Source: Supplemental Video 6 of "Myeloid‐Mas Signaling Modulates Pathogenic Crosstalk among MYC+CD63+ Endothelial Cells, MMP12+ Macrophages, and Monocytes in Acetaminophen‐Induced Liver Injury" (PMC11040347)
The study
The authors examine the liver of mice given an overdose of acetaminophen (APAP, 300 mg/kg as standard, usually studied at 24 h), and test what the receptor Mas does in the cells around the injury, using sequencing, tissue staining and intravital imaging.

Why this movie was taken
To watch immune cells and vessel-lining cells in a living liver. The mouse is LysMcre Mas1f/f (Mas1 deleted in myeloid cells), given APAP. Antibodies injected into the tail vein label CD31 (blue, endothelial cells), Ly6C (red, monocytes) and CD63 (green, a marker used with CD31 to pick out a subset of endothelial cells). The anaesthetised mouse's exposed liver is imaged by DAOSLIMIT, a scanning light-field microscope (63x; 2 s exposure with an 18 or 28 s interval). The movie opens with a title card and set-up drawing. Later frames show 3D-rendered boxes; in the last frame, two boxes appear to show the same volume, the left with a dotted outline around a red area. Scale bar 10 µm; playback ×334. The printed clock's units and zero point are not explained.

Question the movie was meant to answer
How do Ly6C-labelled monocytes behave over time relative to CD63-positive endothelial cells in the injured liver?

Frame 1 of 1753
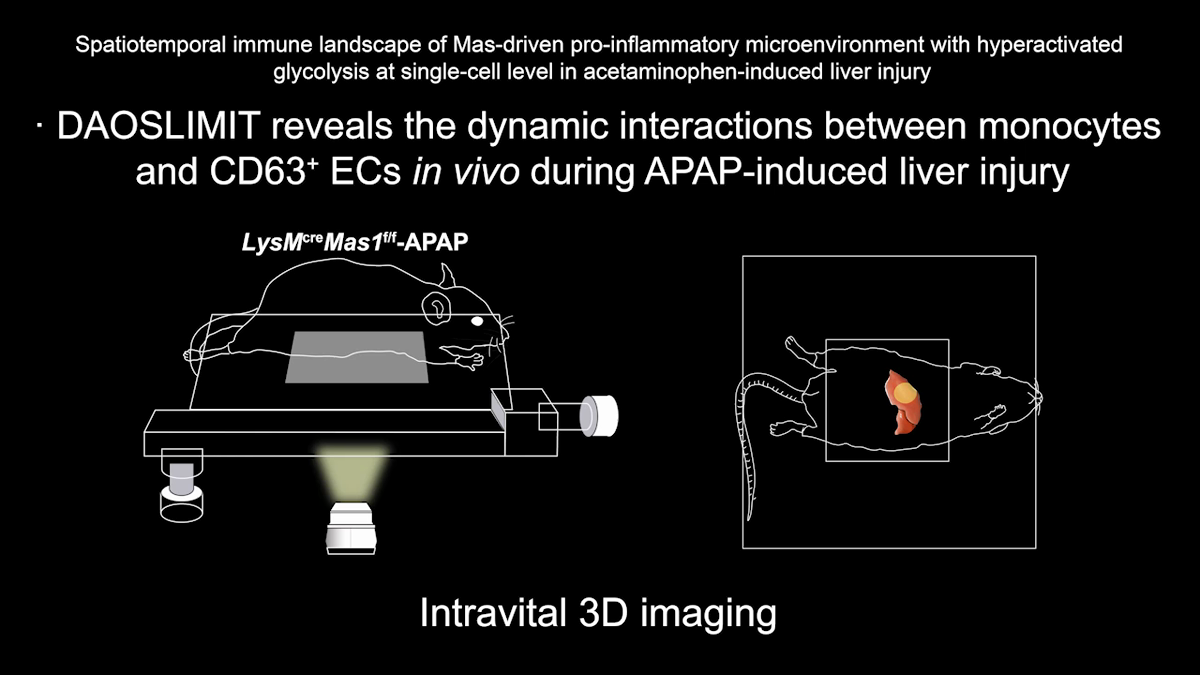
The system is the sinusoidal bed of a living mouse liver, where blood filters slowly between plates of hepatocytes through narrow channels lined by thin, fenestrated endothelial cells. Circulating immune cells pass close enough to touch that lining, so the endothelium can help decide which of them stop.

In other work, hepatocytes near the central veins convert excess APAP to the reactive metabolite NAPQI, exhaust their glutathione and die. Their debris and local chemokines such as CCL2 then draw in Ly6C-high monocytes, which can inflame the tissue and later mature into macrophages that clear and repair it.

Here the myeloid cells lack Mas, a receptor for angiotensin-(1-7), while the endothelium should retain its own Mas gene. CD31 will outline the vessel lining, CD63 with CD31 will pick out an endothelial subset, and Ly6C will mark monocytes, though it can also label other leukocytes and some endothelium. The test is whether monocytes pass, pause or settle beside CD63-positive cells.

No cells are visible yet: the frame shows only the genotype, the APAP treatment and a drawing of the exposed liver over the objective. The injury is therefore known from the treatment, and monocyte behaviour remains open.

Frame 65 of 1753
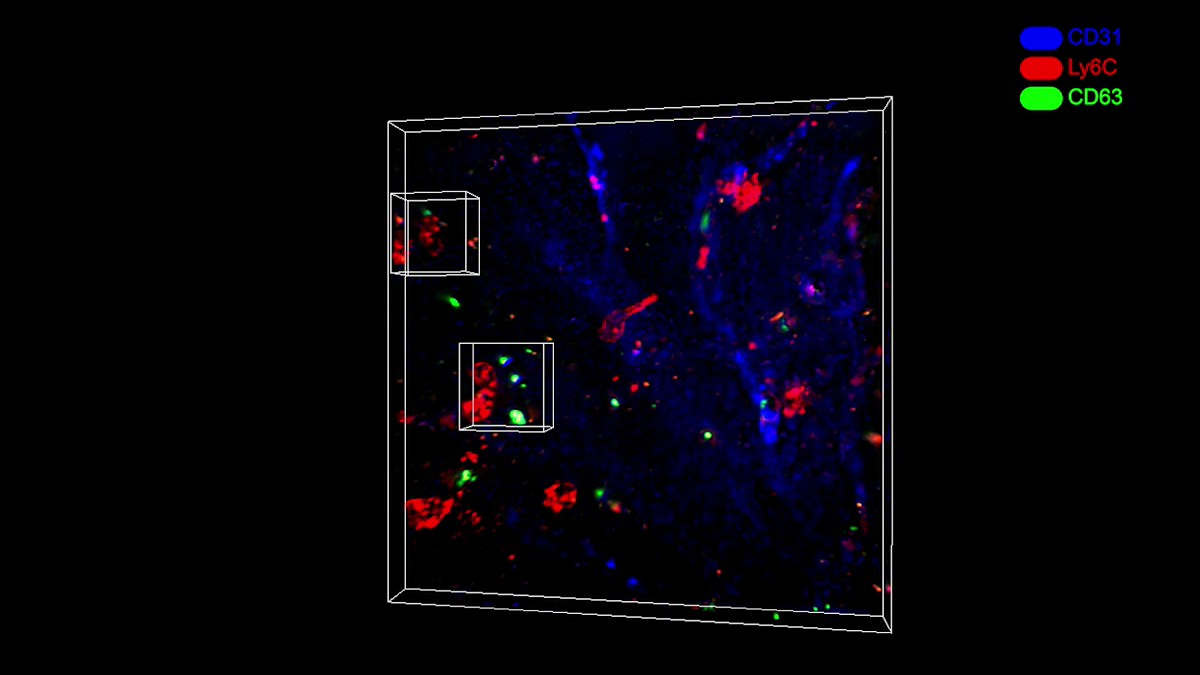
Ly6C-labelled cells, probably monocytes, are present among the vessels of the injured liver, some close to CD63-bearing structures. In one boxed region, two rounded Ly6C-positive cells lie against each other, with several compact CD63 spots a short distance away, some overlapping CD31 as expected for the endothelial subset. Elsewhere, one Ly6C-positive cell has a long, thin extension, perhaps a trailing tail or a body stretched along a sinusoid; a single moment cannot show whether it is crawling.

CD31 traces only broken lengths of vessel. Sinusoidal endothelium often carries little surface CD31, and poor perfusion or damage could also limit labelling.

In other work, endothelial CD63 reaches the surface when storage granules fuse, and helps P-selectin capture leukocytes, so these sites could favour monocyte arrest. However, activated platelets carry both CD63 and CD31, and could account for some of the smallest spots. Proximity alone does not yet establish contact or recruitment.

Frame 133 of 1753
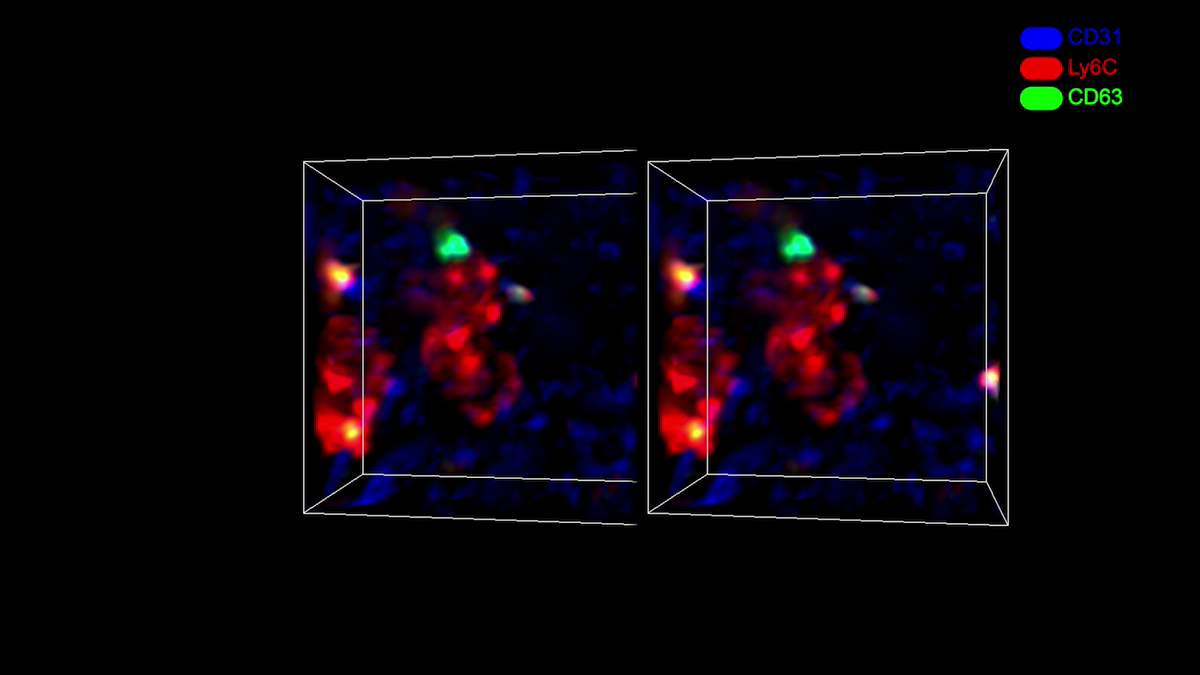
The cells do not visibly move or change shape here. The view closes in on the other boxed region and shows the same volume twice, so the pair is one group of cells, not two events.

One Ly6C-positive body, perhaps two touching monocytes, lies with one end against a compact CD63 site that partly overlaps CD31, making it a candidate for the endothelial subset. The Ly6C label is patchy, with a curved rim around a dark interior, as expected if antibody marks the surface and spares the nucleus. If the contact is real, the monocyte could be held there by adhesion molecules or simply be passing; only its later movement can tell.

A second Ly6C-positive mass lies along a CD31 strand, probably sinusoid wall, and carries small spots with both Ly6C and CD63. These could be attached platelets or the leukocyte's own CD63, since myeloid cells also display it after degranulation. Spots bright in all three channels may be autofluorescent.

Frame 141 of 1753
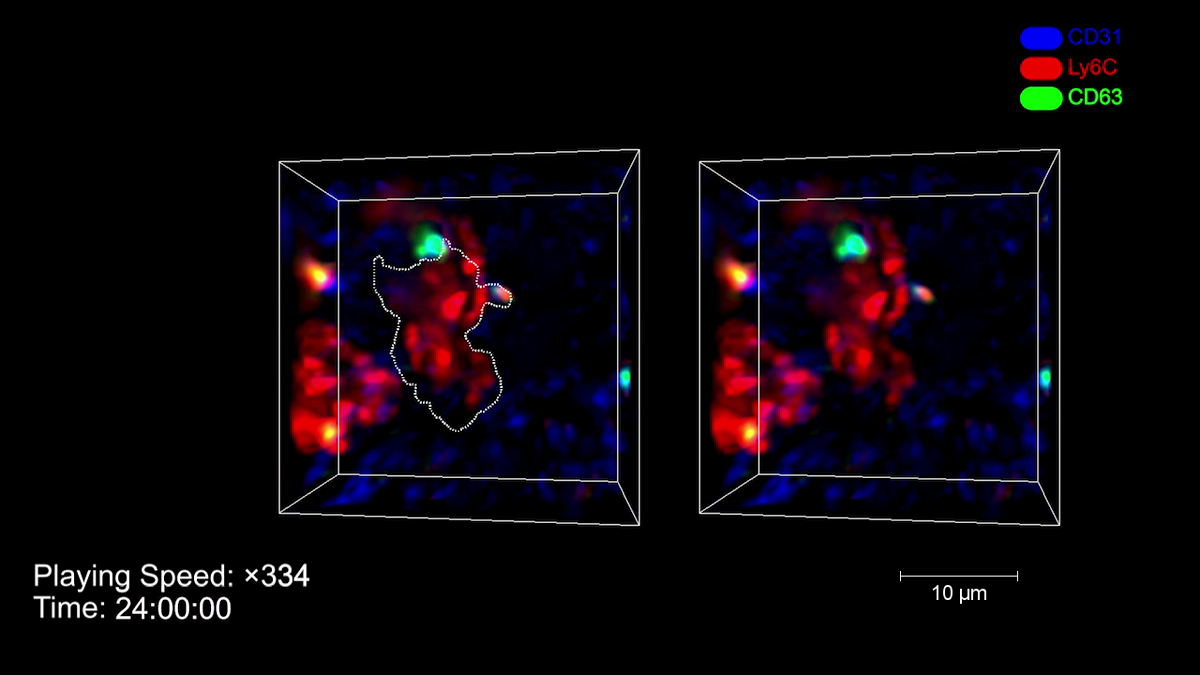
The Ly6C-positive cell, or touching pair, is changing shape around the CD63 site: its far end has drawn back a couple of micrometres, while a thin Ly6C-positive arm now curves a few micrometres up past the CD63 spot. The dotted outline fits its earlier shape, so it probably marks the starting position. The CD63 site itself stays put, as fixed endothelium would, although an adherent platelet also would.

Extension at one end with withdrawal at the other suggests active crawling, probably driven by actin in front and myosin contraction behind, rather than drift in flow. The neighbouring Ly6C-positive mass also pushes out a lobe toward this cell, so the activity is not limited to the CD63 contact.

The shape changed in one step as the clock appeared at 24:00:00, so the elapsed time and speed are unknown. In the same step, one spot at the edge of the volume lost Ly6C but kept CD63 and CD31. No monocyte touches it, so this may be an imaging change rather than a cell giving up label.

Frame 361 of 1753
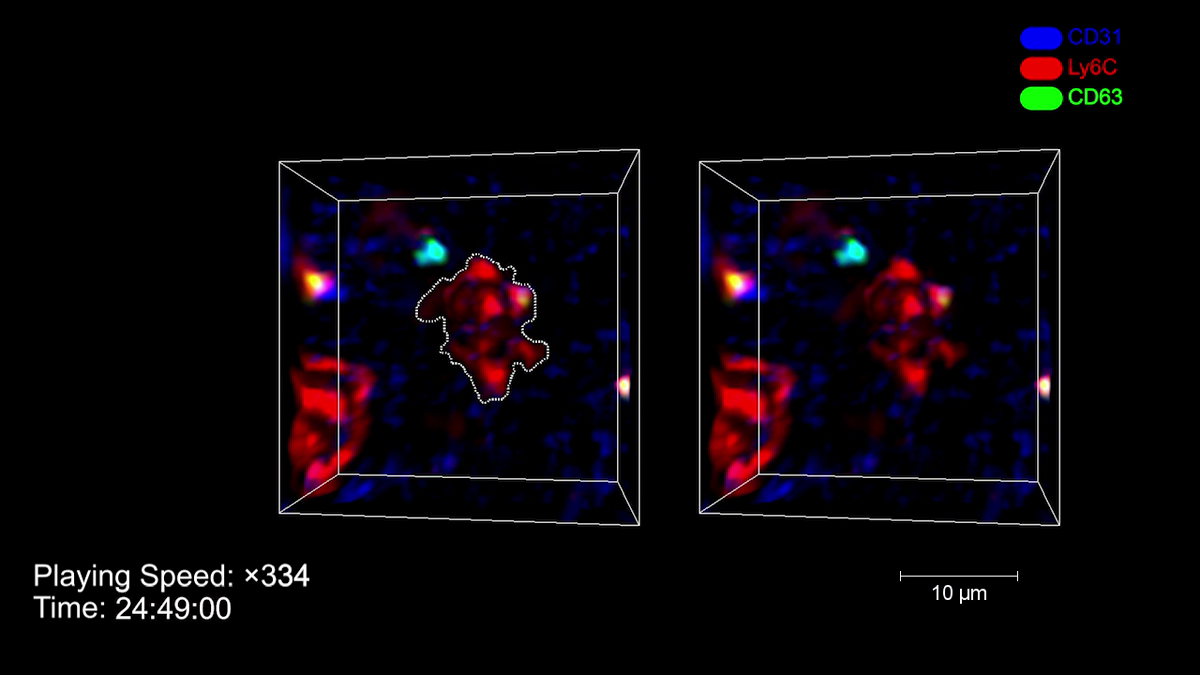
The monocyte behaves as an active, adherent cell that searches locally without settling on the large CD63 site. Within about 8 minutes it withdraws from that site and presses against the neighbouring Ly6C-positive mass. From about 24:07 to 24:16 its signal mostly lies as two bodies a few micrometres apart, one against the mass, and the authors' outline takes in both or switches between them. This could be one cell with a thin, dim waist, or the possible touching pair parting and rejoining. By 24 minutes there is one elongated body about 14 µm long.

It then turns back toward the CD63 sites and finishes compact and lobed, only about 4 µm from its starting position. From about 24:34 its outlined edge at times reaches the large site, but its bright Ly6C mostly stops about 2 µm short, so renewed contact is uncertain.

Its flank touched a second, smaller CD63-positive spot at the outset, left it, and has stayed at it since about 24:26. That spot may be endothelium, a platelet or a held fragment. Repeated extension and retraction with little net travel suggests actin-driven probing around one modest foothold. The large site stays fixed, as anchored endothelium would.

The large site gains strong Ly6C for single samples and loses it again, and the edge spots switch too, so Ly6C on a small fixed site does not by itself show monocyte contact. The playback speed fits a clock in hours:minutes:seconds, probably after APAP. The outline follows the cell rather than marking its start.

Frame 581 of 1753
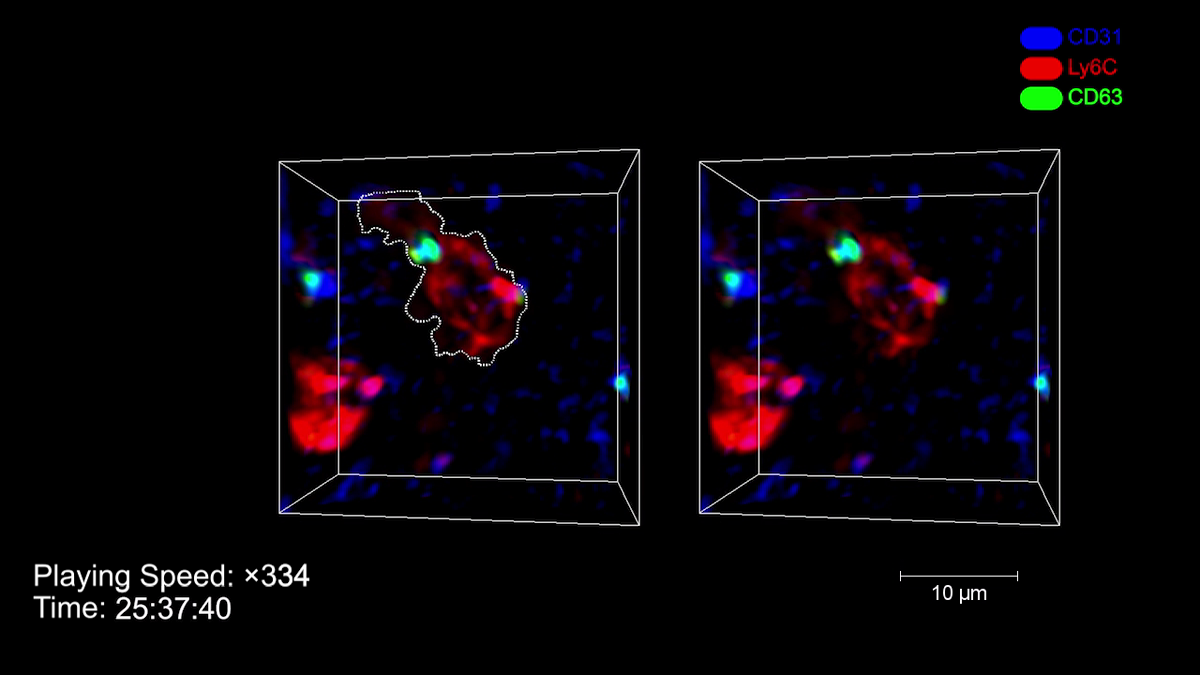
The monocyte has switched from roaming to holding on. From about 24:53 it closes on the large CD63 site again, and it touches that site or lies within about 1.5 µm of it at nearly every later sample, about 45 minutes in all. Its other flank never leaves the smaller CD63 spot, so it spans two fixed points about 9 µm apart. Its lobes still change, but the body barely travels and ends as a smoother oval, Ly6C at the rim. That fits firm adhesion, probably through integrins binding ICAM-1 or VCAM-1, with weak probing at the edges. My earlier "without settling" therefore applies only to the first 49 minutes.

The outlined arm beyond the site is less certain: a faint Ly6C patch already lay there before contact, so it could belong to another cell.

The neighbouring Ly6C-positive mass shrinks and swells at the volume's border, perhaps one cell moving in and out or successive cells passing. The two edge spots also gain and lose Ly6C, only partly together and with no monocyte touching them, so this flicker says little about contact. Without Mas-intact cells here, the retention cannot be attributed to Mas loss.

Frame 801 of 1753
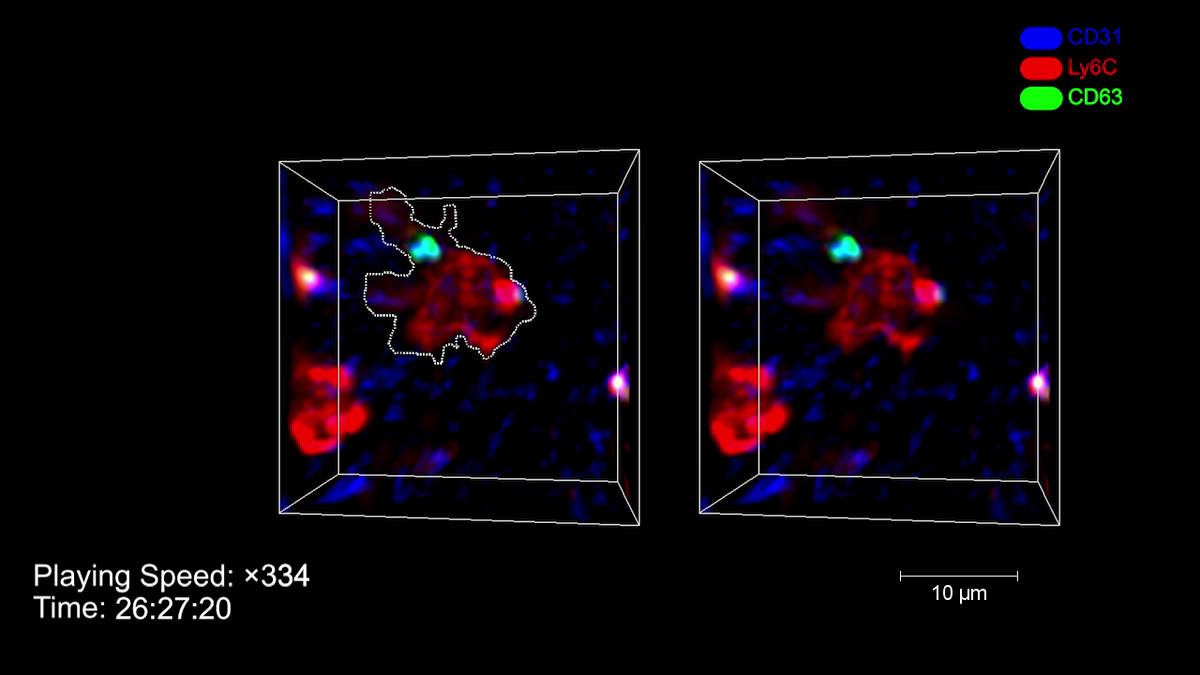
The monocyte stays anchored between the two CD63-positive sites, extending its retention to about 90 minutes since 24:57, while continually remodelling the rest of its body. Around 25:54 to 26:02 it spreads and its Ly6C signal surrounds the large site; by 26:10 a cleft has opened beside that site, and the cell then becomes more compact before broadening again. Twice its flank narrows to a short beak that still reaches the smaller spot, as expected if adhesion holds the tip while cortical contraction pulls the body back. This looks like sustained local probing, with no visible uptake of either site.

The faint Ly6C patch beyond the large site persists around 26:12 to 26:18 even when the outline largely excludes it, strengthening the case for a separate structure.

The neighbouring Ly6C-positive mass is nearly gone from about 25:56 to 26:16, then a rounded, rimmed cell appears there by about 26:19: either a return or a new arrival. The two edge spots now gain and lose Ly6C independently of each other. No monocyte touches them, so the switching still cannot be read as contact.

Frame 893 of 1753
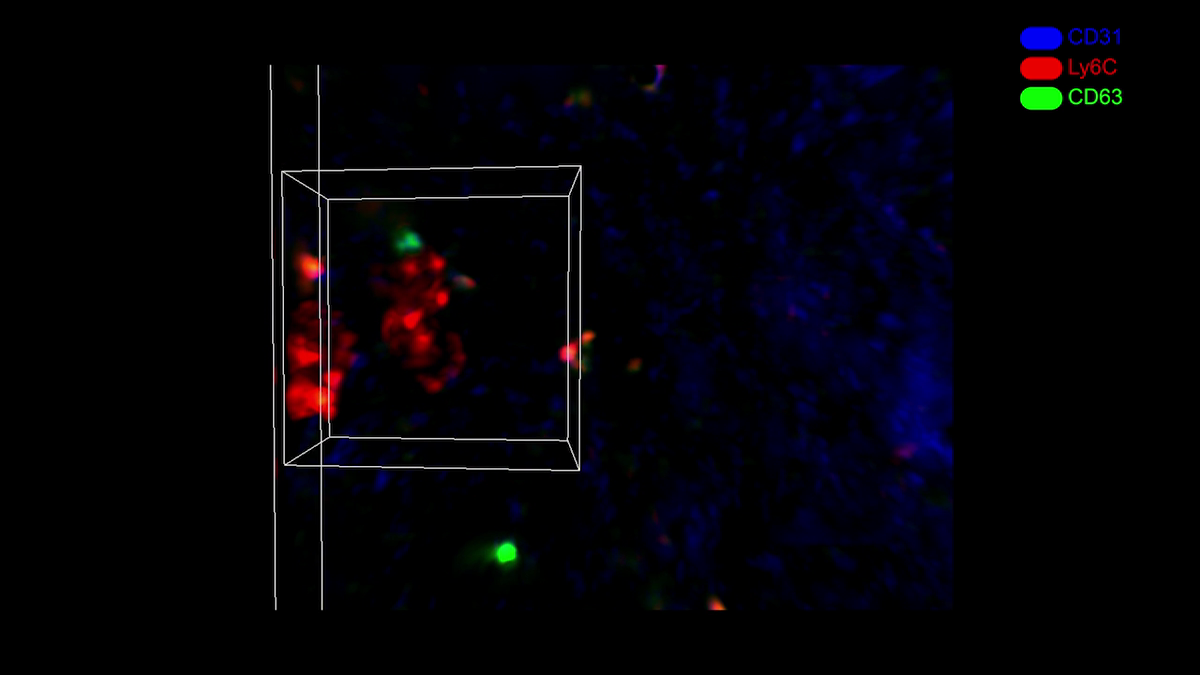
The monocyte lets go of both CD63-positive sites, ending about 90 minutes beside the large one and about two hours at the smaller one. At 26:30 only a thin Ly6C-positive beak still reaches the smaller spot, and by 26:34 that link is broken. A gap of only 1 to 2 µm opens beside the large site; around 26:39 the cell is back within about 1 µm, then it moves off to 2 to 3 µm. By 26:44 it has stretched to about 14 µm, with its lower end extending alongside the neighbouring Ly6C-positive mass. Thinning to a tether and then recoiling suggests contraction overcame weakening adhesions, probably as integrin bonds turned over. From 26:33 to 26:38 the signal falls into two parts and the outline switches between them, so a second cell there is possible.

Both sites stay in place, so the monocyte carries neither off. The smaller spot keeps some Ly6C, either its own or membrane left behind. The faint patch beyond the large site also persists, which supports a separate structure.

The neighbouring mass nearly vanishes and returns twice within minutes, so its identity remains open. The final wider view has no clock and shows the opening moment again, with the cell in its first shape against the large site, so it is not a return. There, another bright CD63 site has no Ly6C-positive cell beside it, so a CD63 site is not always occupied.

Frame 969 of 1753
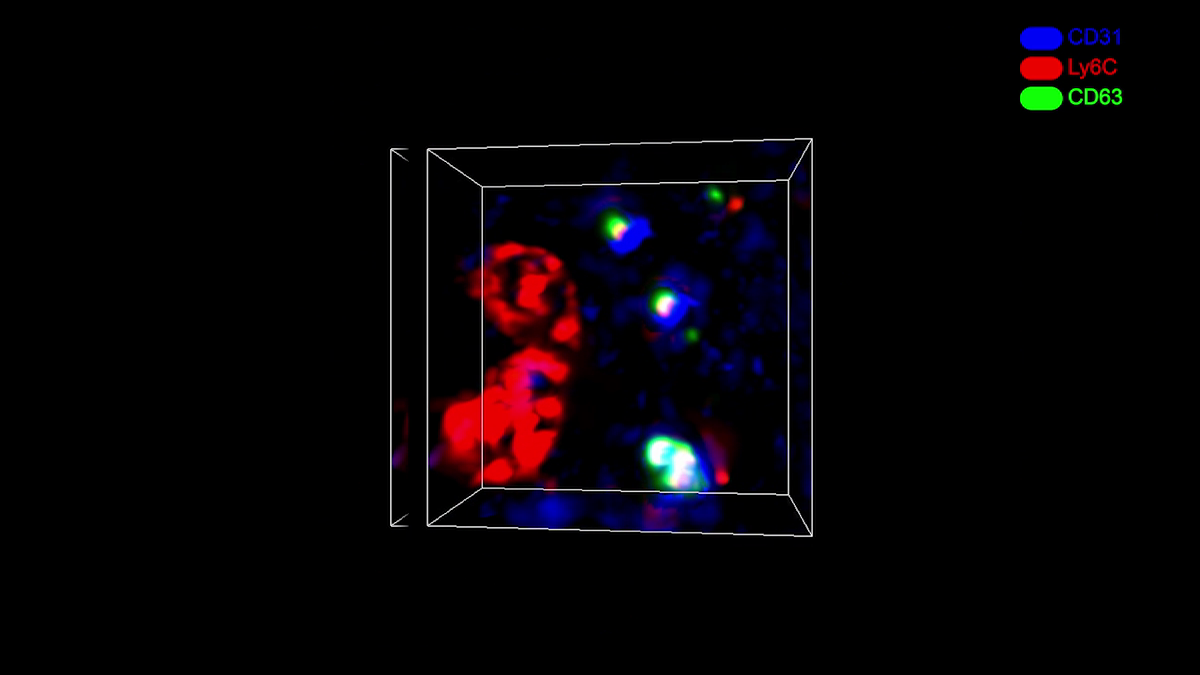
The cells do not visibly change: they keep their shapes and spacing, including the Ly6C-positive cell with the long extension, so this is probably one moment seen from new angles. It gives a second test of whether CD63-positive sites hold monocytes.

Here the two abutting Ly6C-positive cells described early on lie beside three larger CD63 sites, separated from them by a gap of less than about one cell diameter. The upper cell is rounded, with a Ly6C-bearing rim and darker interior; the lower is brighter and more lobed, and could be more than one cell. They touch each other but apparently none of these sites, so attachment to a neighbouring leukocyte or to unlabelled sinusoid wall may be holding them.

Two sites have CD63 beside a CD31 patch, which fits the endothelial subset, but they are much smaller than a whole endothelial cell. They could be local membrane patches or adherent platelets. The largest carries all three labels, so captured leukocyte membrane, endothelial Ly6C or autofluorescence remains possible.

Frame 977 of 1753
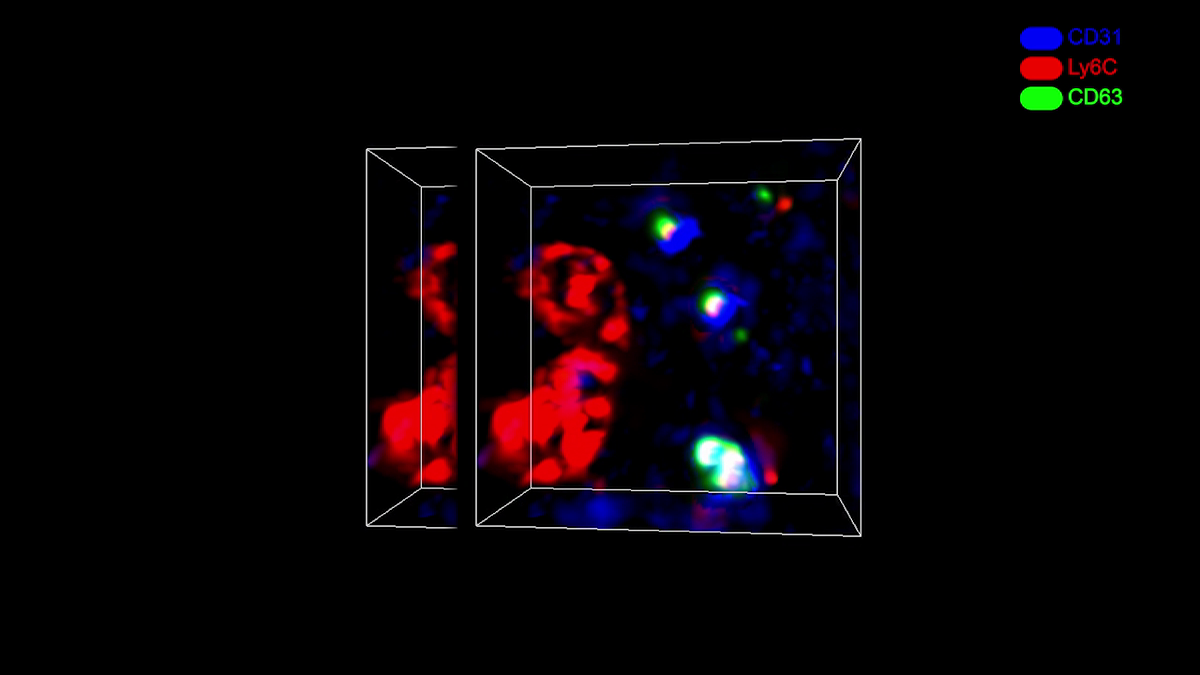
The cells do not visibly change: both Ly6C-positive cells and the three larger CD63 sites keep their shapes and spacing while a second copy of the same volume slides out beside the first. The copied cells are therefore not new arrivals. The still view gives a useful baseline, because these probable monocytes start clear of the larger CD63 sites, whereas the monocyte in the other region began against one. Any later approach would be new contact.

The upper cell has a Ly6C patch inside its rim. It could be antibody taken up with the receptor, or a fold of surface membrane seen through the depth of the volume. The lower cell has a small CD31 patch within its outline, which could be vessel wall in front of or behind it, or the leukocyte's own CD31, since monocytes carry some. That overlap makes attachment to unlabelled or weakly labelled sinusoid wall plausible, but does not show it.

